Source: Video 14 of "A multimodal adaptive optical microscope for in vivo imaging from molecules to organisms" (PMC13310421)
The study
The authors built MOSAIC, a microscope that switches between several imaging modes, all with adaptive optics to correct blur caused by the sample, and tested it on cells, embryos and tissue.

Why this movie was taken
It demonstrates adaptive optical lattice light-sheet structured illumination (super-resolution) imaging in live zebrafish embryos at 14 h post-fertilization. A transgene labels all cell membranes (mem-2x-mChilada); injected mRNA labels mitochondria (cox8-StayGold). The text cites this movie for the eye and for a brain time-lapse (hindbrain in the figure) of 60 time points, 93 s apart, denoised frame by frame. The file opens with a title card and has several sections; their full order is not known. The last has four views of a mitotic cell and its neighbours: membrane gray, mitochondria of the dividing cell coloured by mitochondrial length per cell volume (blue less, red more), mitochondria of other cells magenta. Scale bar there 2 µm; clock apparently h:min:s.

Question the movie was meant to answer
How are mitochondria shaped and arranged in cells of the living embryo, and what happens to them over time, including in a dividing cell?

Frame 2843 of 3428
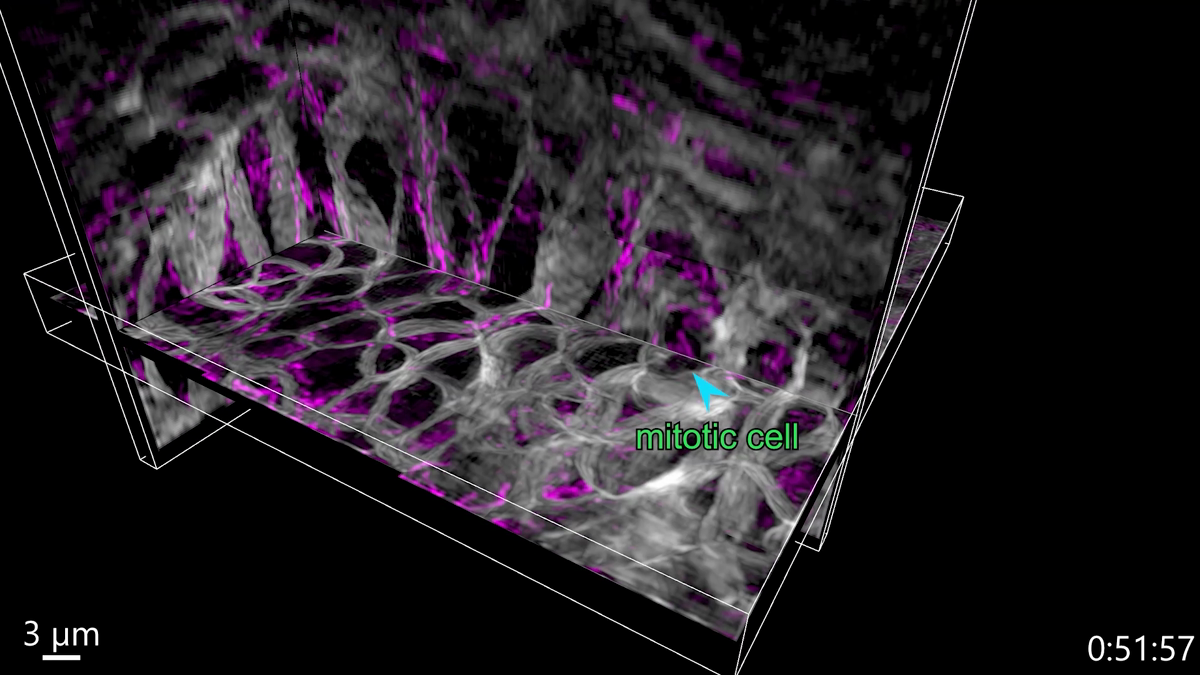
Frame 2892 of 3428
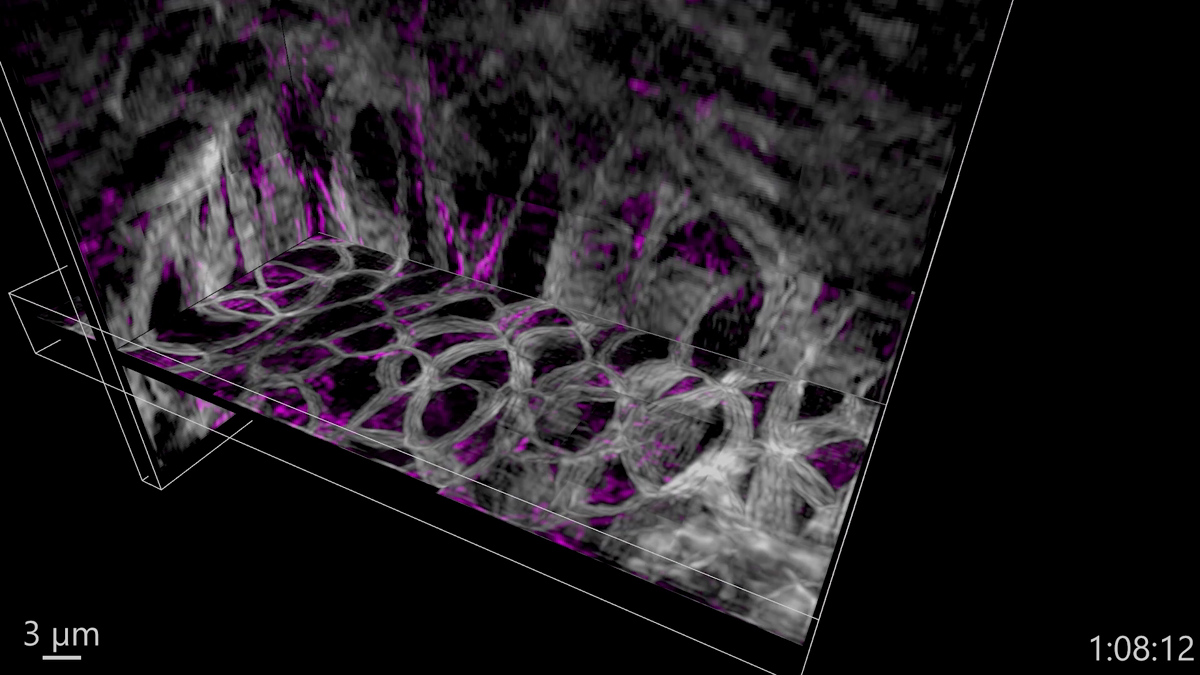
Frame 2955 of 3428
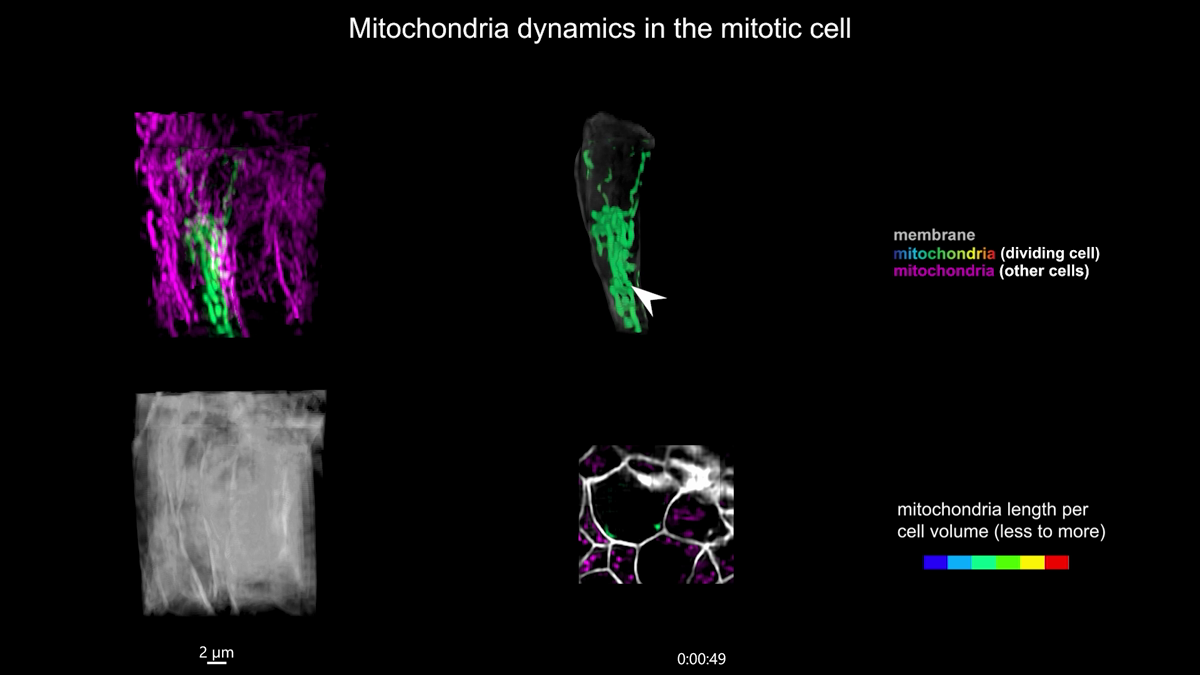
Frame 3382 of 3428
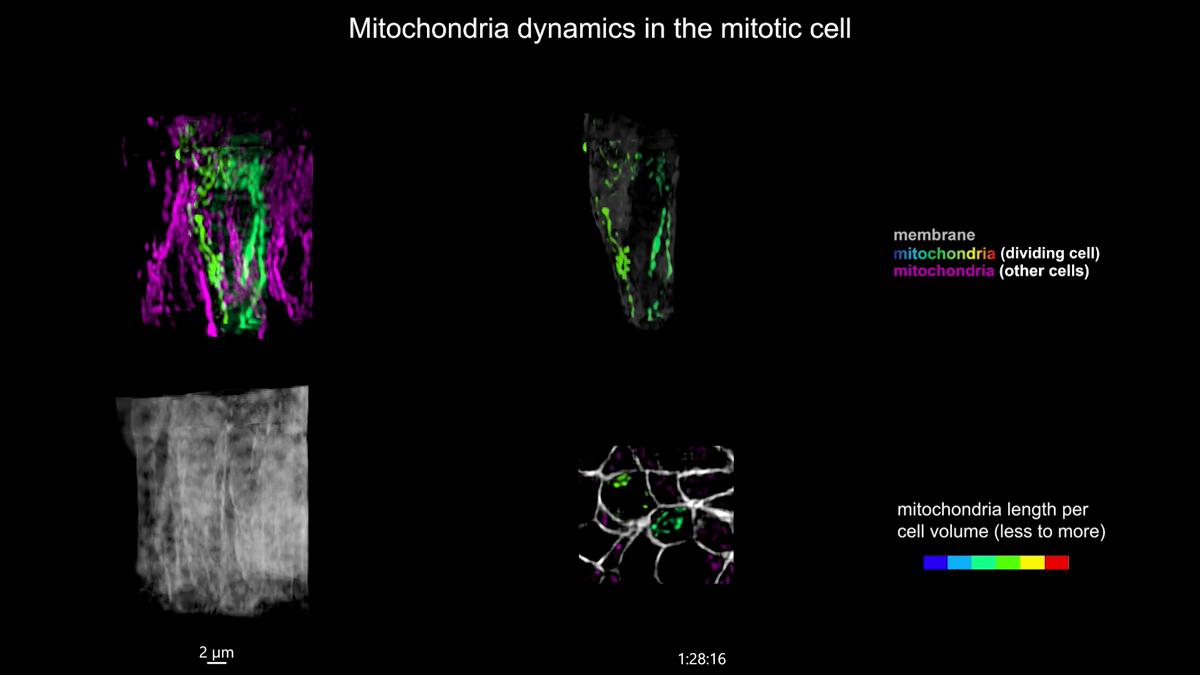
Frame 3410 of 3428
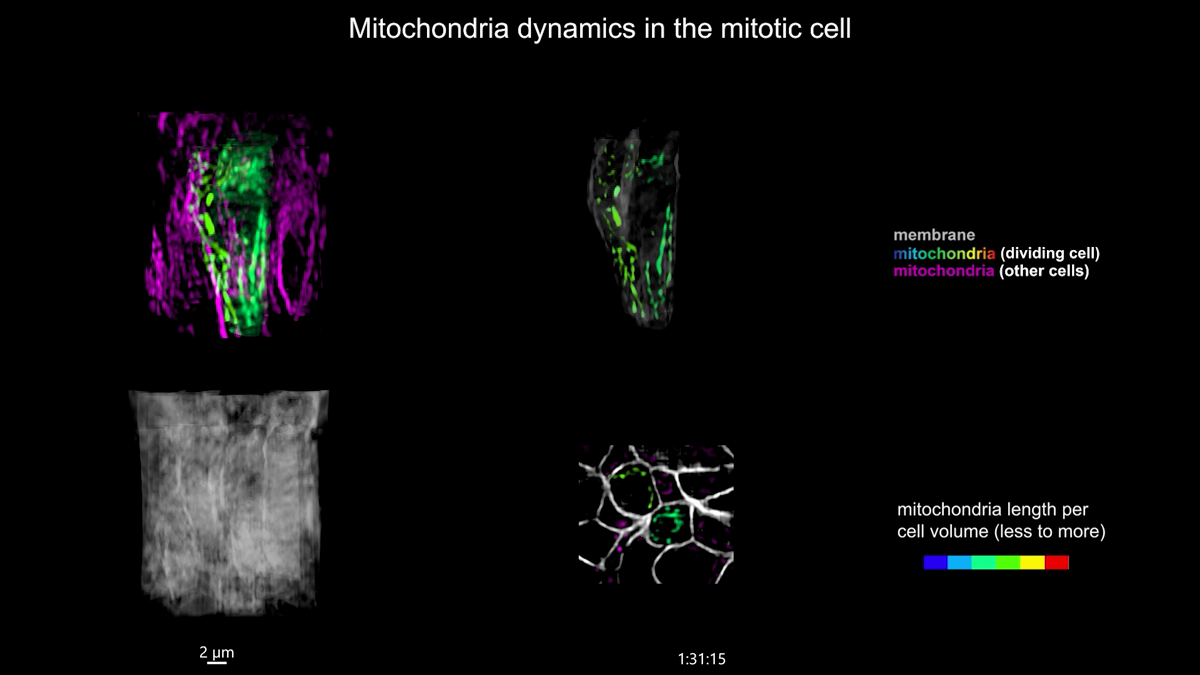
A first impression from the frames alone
Sisters start on opposite sides of the mother's mitochondrial length-per-volume score, then move closer. Seen: the mother stays on the third scale step. Just after cleavage (0:53:48 to 0:55:01) one daughter scores on the second step and the other upper-middle, so the two values straddle the mother's. By 1:14:26 they are close, mainly because the lower one rises. Inference: values either side of the mother's are what unequal sharing of a roughly conserved mitochondrial length would give. The lower daughter's later rise would need added length, shrinking volume or better detection. Known: unequal mitochondrial inheritance has been linked to neuronal fate in chick neuroepithelium. One division, a stepped scale and automated segmentation keep this preliminary.

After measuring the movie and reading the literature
Sister cells scored differently for mitochondria; cause unclear
In the one scored division, two sister brain cells in a zebrafish embryo are coloured as having different amounts of mitochondria per cell size, but the one coloured as poorer soon shows at least as much mitochondrial length, so the movie cannot show that mitochondria were shared unequally.

This rests on one division. The test that would settle it, 3D mitochondrial length and cell volume for mother and daughters, cannot be run from the movie, and my projected substitute for that ratio failed its control.

What is seen is as the first reader wrote. A neuroepithelial cell in the zebrafish brain divides. The mother's mitochondria stay on step 3 of six. The split is first seen at 0:52:34, and the daughters then sit on steps 2 and 4. Between 1:07:15 and 1:08:28 the lower one moves to step 3; its sister never changes. The cells keep their places in the xy panel. If steps are equal, the gap is 0.1 to 0.3 before and 0 to 0.2 after, so convergence holds for steps but not necessarily for values.

Does the lower daughter hold less mitochondrial length? At the recolouring it does: the projected ratio is 0.45 to 0.73 at frame 3205, and 0.51 to 0.91 at 3199. This supports the first reader. But at 3193 the same side had more (1.10 to 1.48), and in 11 of 12 sampled frames from 3211 to 3277 the low-scored daughter had more than its sister, at every threshold. These frames are not independent and sisters overlap in the later ones. At the step change I saw no gain in length and no loss of area in the one slice available. A lasting deficit of length is therefore unlikely; a brief one is possible.

Length per volume is what the colour encodes, and here I cannot judge. On four isolated cells my proxy ordered step 2 below step 3 in 28 of 28 frames, but gave step 1 against step 3 as 0.84 where less than 0.5 is expected, and misordered steps 1 and 2 in 20 of 28.

Three causes remain untested. Segmentation is my first choice (about 50%): membranes are open or faint when the pair is split, cyan mitochondria lie outside the drawn surface in Fig. 5e, and the process is cut by the crop. A larger volume in the daughter keeping the basal process is next (25%), though silhouettes and one slice do not favour it. Transient unequal length is third (15%).

Fig. 5e already prints the split, uncommented; Supp. Figs 19 to 21 add no numbers on this cell. Unequal inheritance is established in chick over many divisions (PMC12706016), and straddling densities in worm (PMC12322191). Only the later one-step rise, in one cell, is left as new.

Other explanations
1) Larger volume in the lower daughter, with similar or more length (about 25%). For: it keeps the basal process and shows more projected length in 11 of 12 frames; depth is unseen. Against: silhouette volume ratio 0.77-1.56 from 3211 to 3247, mostly below the roughly 1.6-2 needed; smaller xy area than its sister from 3235, in one slice.
2) Unequal inheritance of mitochondrial length, corrected within minutes (about 15%). For: less length in the lower daughter at 3199-3205, probably one or two time points, as the reader proposed; chick precedent. Against: 3193 is opposite, 11 of 12 later frames are not lower, and the colour changes only about 14 min later.
3) Lasting unequal inheritance of length (about 5%). Against: the same 11 of 12 frames.
4) Label swap, camera rotation, bleaching of hue or compression (together about 5%). Against: continuous xy positions and fixed palette hues.

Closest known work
Nearest: PMC12706016 (opened, passages read). Chick neuroepithelium, live: sister mitochondrial volumes are often unequal after cytokinesis, sister cell volumes nearly equal, the poorer sister becomes a neuron. Same: sister comparison in live vertebrate neuroepithelium. Differs: many divisions, mitochondrial volume, fates followed.
PMC12322191 (opened, passages read). C. elegans QL.p: density 0.041 in the mother, 0.047 and 0.028 in the daughters, so straddling is known. Differs: worm, unequal cell sizes.
PMC13310421 (source, opened): same cell, same split in Fig. 5e.
Left as new: only the movie's single later one-step rise in one zebrafish daughter, cause untested. My searches returned no equivalent zebrafish measurement.

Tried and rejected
Against my own reading: the length-per-volume proxy failed its two-step control (step 1/step 3 median 0.84; step 1 below step 2 in 8 of 28 frames), so I withdrew the claim that density contradicts the colours. The deficit at 3199-3205 favours the first reader. In the control, length alone does not rank the score either (step 2/step 6 length ratio 1.27). Moving the interface by up to 6 px widens the density ratio to 0.23-2.88.
Rejected: label swap; hue drift. Not supported: visible length gain or slice-area loss at the switch. Not decidable: a neighbour taken for the lower daughter at 3205-3217; mother/daughter conservation, because the mother's projected mitochondria overlap. Ignored: watershed leak at 3295 (14,345 px). Video 8 has no score.

